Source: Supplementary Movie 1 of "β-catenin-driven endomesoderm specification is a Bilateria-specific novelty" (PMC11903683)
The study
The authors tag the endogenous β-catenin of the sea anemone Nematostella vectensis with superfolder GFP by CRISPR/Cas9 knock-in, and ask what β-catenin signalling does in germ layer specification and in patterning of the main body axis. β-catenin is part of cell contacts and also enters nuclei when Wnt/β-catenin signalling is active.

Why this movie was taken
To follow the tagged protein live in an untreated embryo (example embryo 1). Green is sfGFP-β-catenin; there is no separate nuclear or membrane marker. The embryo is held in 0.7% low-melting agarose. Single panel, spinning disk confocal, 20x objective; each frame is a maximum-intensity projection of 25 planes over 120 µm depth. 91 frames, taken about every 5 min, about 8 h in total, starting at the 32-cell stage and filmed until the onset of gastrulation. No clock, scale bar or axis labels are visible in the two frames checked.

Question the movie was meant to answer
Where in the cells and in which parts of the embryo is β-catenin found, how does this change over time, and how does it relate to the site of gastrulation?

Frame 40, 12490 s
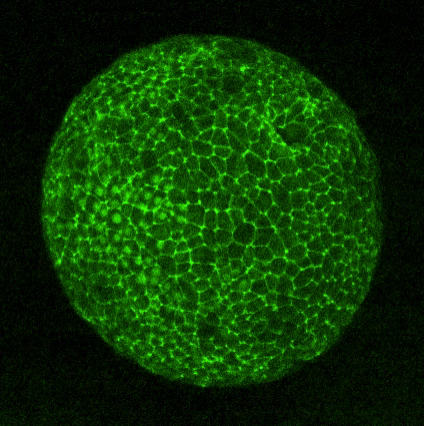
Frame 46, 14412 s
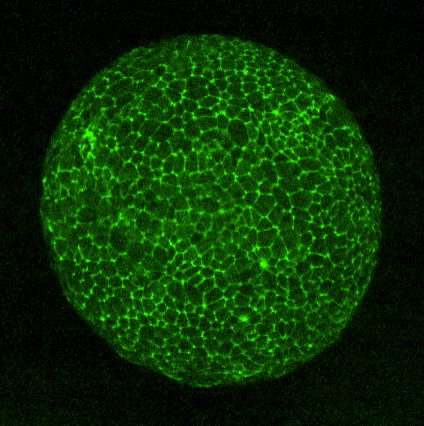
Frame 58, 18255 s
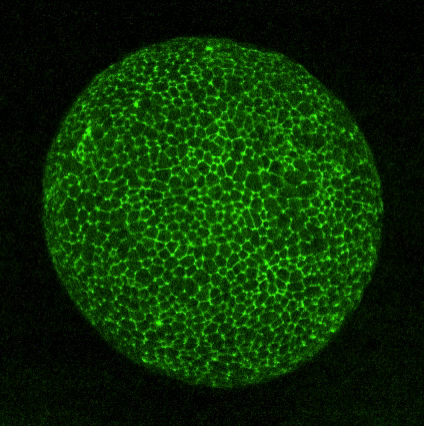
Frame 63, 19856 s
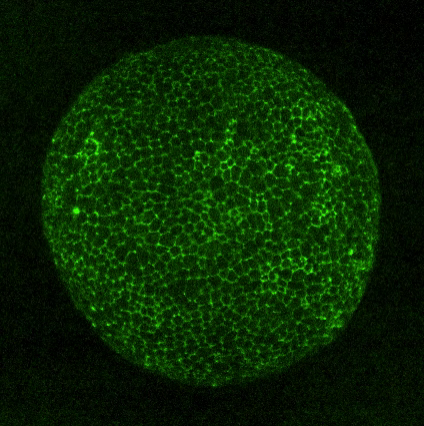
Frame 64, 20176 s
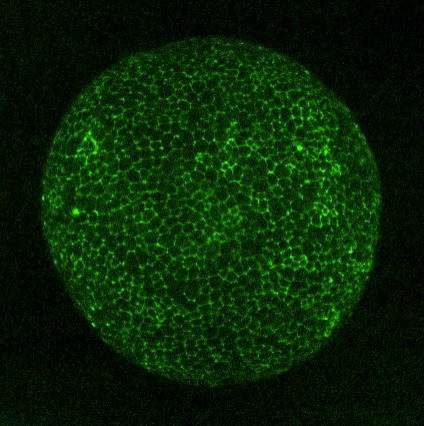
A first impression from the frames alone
The constricting domain begins almost next to the strongest former nuclear β-catenin, not at the far end from it. Seen: the last strongly filled nuclei (frames 37-40) form a patch that reaches nearly to the middle of the visible face. The domain's near edge (frames 73-74) appears only a narrow strip of cells beyond that limit. Allowing for the curve of the sphere, the brightest patch lies much closer to the domain than 180 degrees, probably nearer a quarter turn from its centre. Inference: 'opposite side' in my notes is too coarse. Peak signalling may flank the prospective gastrulation domain, and the nuclear border may set where constriction stops. Limb foreshortening could hide equally bright nuclei farther away, and cells were not traced.

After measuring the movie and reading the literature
Gastrulation patch starts where nuclear β-catenin ends
In the two untreated sea anemone embryos filmed, the patch of cells that starts to fold inward came from tissue without nuclear β-catenin that borders on tissue with it, as the source paper's marker staining already shows, but the strongest β-catenin was not found to sit at that border.

Question. The first reader saw that the last bright β-catenin nuclei reach almost to the later constricting patch, and proposed that signalling peaks beside that patch rather than opposite it.

What failed or could not be tested comes first. Signal does not peak at the border. In movie 1, frame 30, nuclei near the domain edge have median brightness 162-164 and those 20-30 degrees away 193; only 1 of the 10 brightest lies within 5 degrees. In Movie 2, frame 26, the nucleus-to-cytoplasm ratio rises away from the border; frame 23 of movie 1 is flat. Movie 2 frame 33 is too saturated to use. The far side is not imaged, so the pole itself remains untested.

Adjacency is real. Tissue was followed by optical flow, reversing to 1.6 and 2.7 px, and the constricting domain was carried back in time. Of hand-marked nuclear-positive cells, 0 of 80 (movie 1) and 3 of 86 (Movie 2) lay inside it. Of negative cells, 34 of 51 and 40 of 47 lay inside. The rest lay outside, up to 17 degrees away in movie 1, so a belt of negative, non-constricting cells is not excluded. Marking was not blind, and outlines rotated by about 20 degrees fit movie 1 as well, so this is not a cell-by-cell match. The strip seen in raw frames is partly contraction: the domain falls from 0.177 to 0.074 of the visible hemisphere. With a GSK3 inhibitor, nuclei are positive throughout and I saw no patch in the frames viewed.

The bright patch of frames 37-39 lies between rounded, mitotic-looking cells, while one cycle earlier nuclei filled a broader field. I read it as an interphase island during asynchronous division; without a DNA marker that is inference.

Geometry. Patch and domain centres are 59 degrees apart on the visible face. The paper's two-thirds positive embryo puts the border about 70 degrees from the animal pole. 'Opposite' there describes territories, not points.

Literature. The paper draws the border on this movie, shows strong nuclei abutting ERG cells at 9 hpf, the same border in 8 hpf controls, and draws endomesoderm next to positive cells. Haillot et al. describe a precisely defined β-catenin-negative mesoderm domain. New here are only the live counts in two embryos.

Verdict. An expected consequence of the published pattern. That the border sets where constriction stops fits published perturbations but was not tested here.

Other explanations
1) Signal peaks in a belt flanking the domain. Against: brightness is lower at the border in Movie 1 f30 and the ratio rises away from it in Movie 2 f26. For: some bright nuclei do sit at the edge (1 of the top 10 within 5 deg in Movie 1); only 4 nuclei are in the nearest Movie 1 bin; main f23 flat; f33 saturated; far pole unseen. Probability 0.07.
2) The f37-40 bright patch is a true local maximum. Against: it lies between rounded cells and nuclei filled a broader field one cycle earlier. Judged by eye without DNA. Probability 0.15.
3) Rotation or drift brings separate borders together. Against: tracking reverses to 1.6-2.7 px and tracked outlines fit better than untracked ones, 0.83 against 0.63 and 0.91 against 0.73; legend says no rotation. For: a slip of up to about 20 deg in rotation would not be detected by the fit alone. Probability 0.05.
4) A belt of nuclear-negative, non-constricting cells remains between domain and nuclei. For: 17 of 51 negatives outside in Movie 1 and 7 of 47 in Movie 2. Against: in Movie 2 all 7 lie within 6.5 deg; outlines are thresholded and some cells may be mitotic. Probability 0.35.

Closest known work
PMC11903683 (source, opened): same border, with ERG in fixed embryos and as separate live frames. PMC12381260 (Haillot 2025, opened by passages): mesoderm in a 'very precisely defined β-catenin-negative domain', β-catenin represses mesoderm outside it; same logic from gene expression and perturbation. PMC3035026 (opened by passages): gastrulation at the animal pole, older view with β-catenin activity there. PMC3531958 seen only as a search result. Left as new: only the live back-mapping of the constricting outline in two embryos and the absence of a brightness peak at the border.

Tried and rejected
Automatic nuclear detection by opening plus top-hat and LoG with ring contrast marked junction vertices and was dropped; watershed split cells. The detector of a check was weak: in main its tracked score (0.62, 0.64) did not beat the best rotated outline (0.62, 0.65), so hand-marked cells were used for the counts. Threshold domain masks failed for Movie 2 in a check and were replaced. One optical-flow run returned nothing and one back-mapping ran out of memory; both were rerun. Peak at the border: tested, not supported.

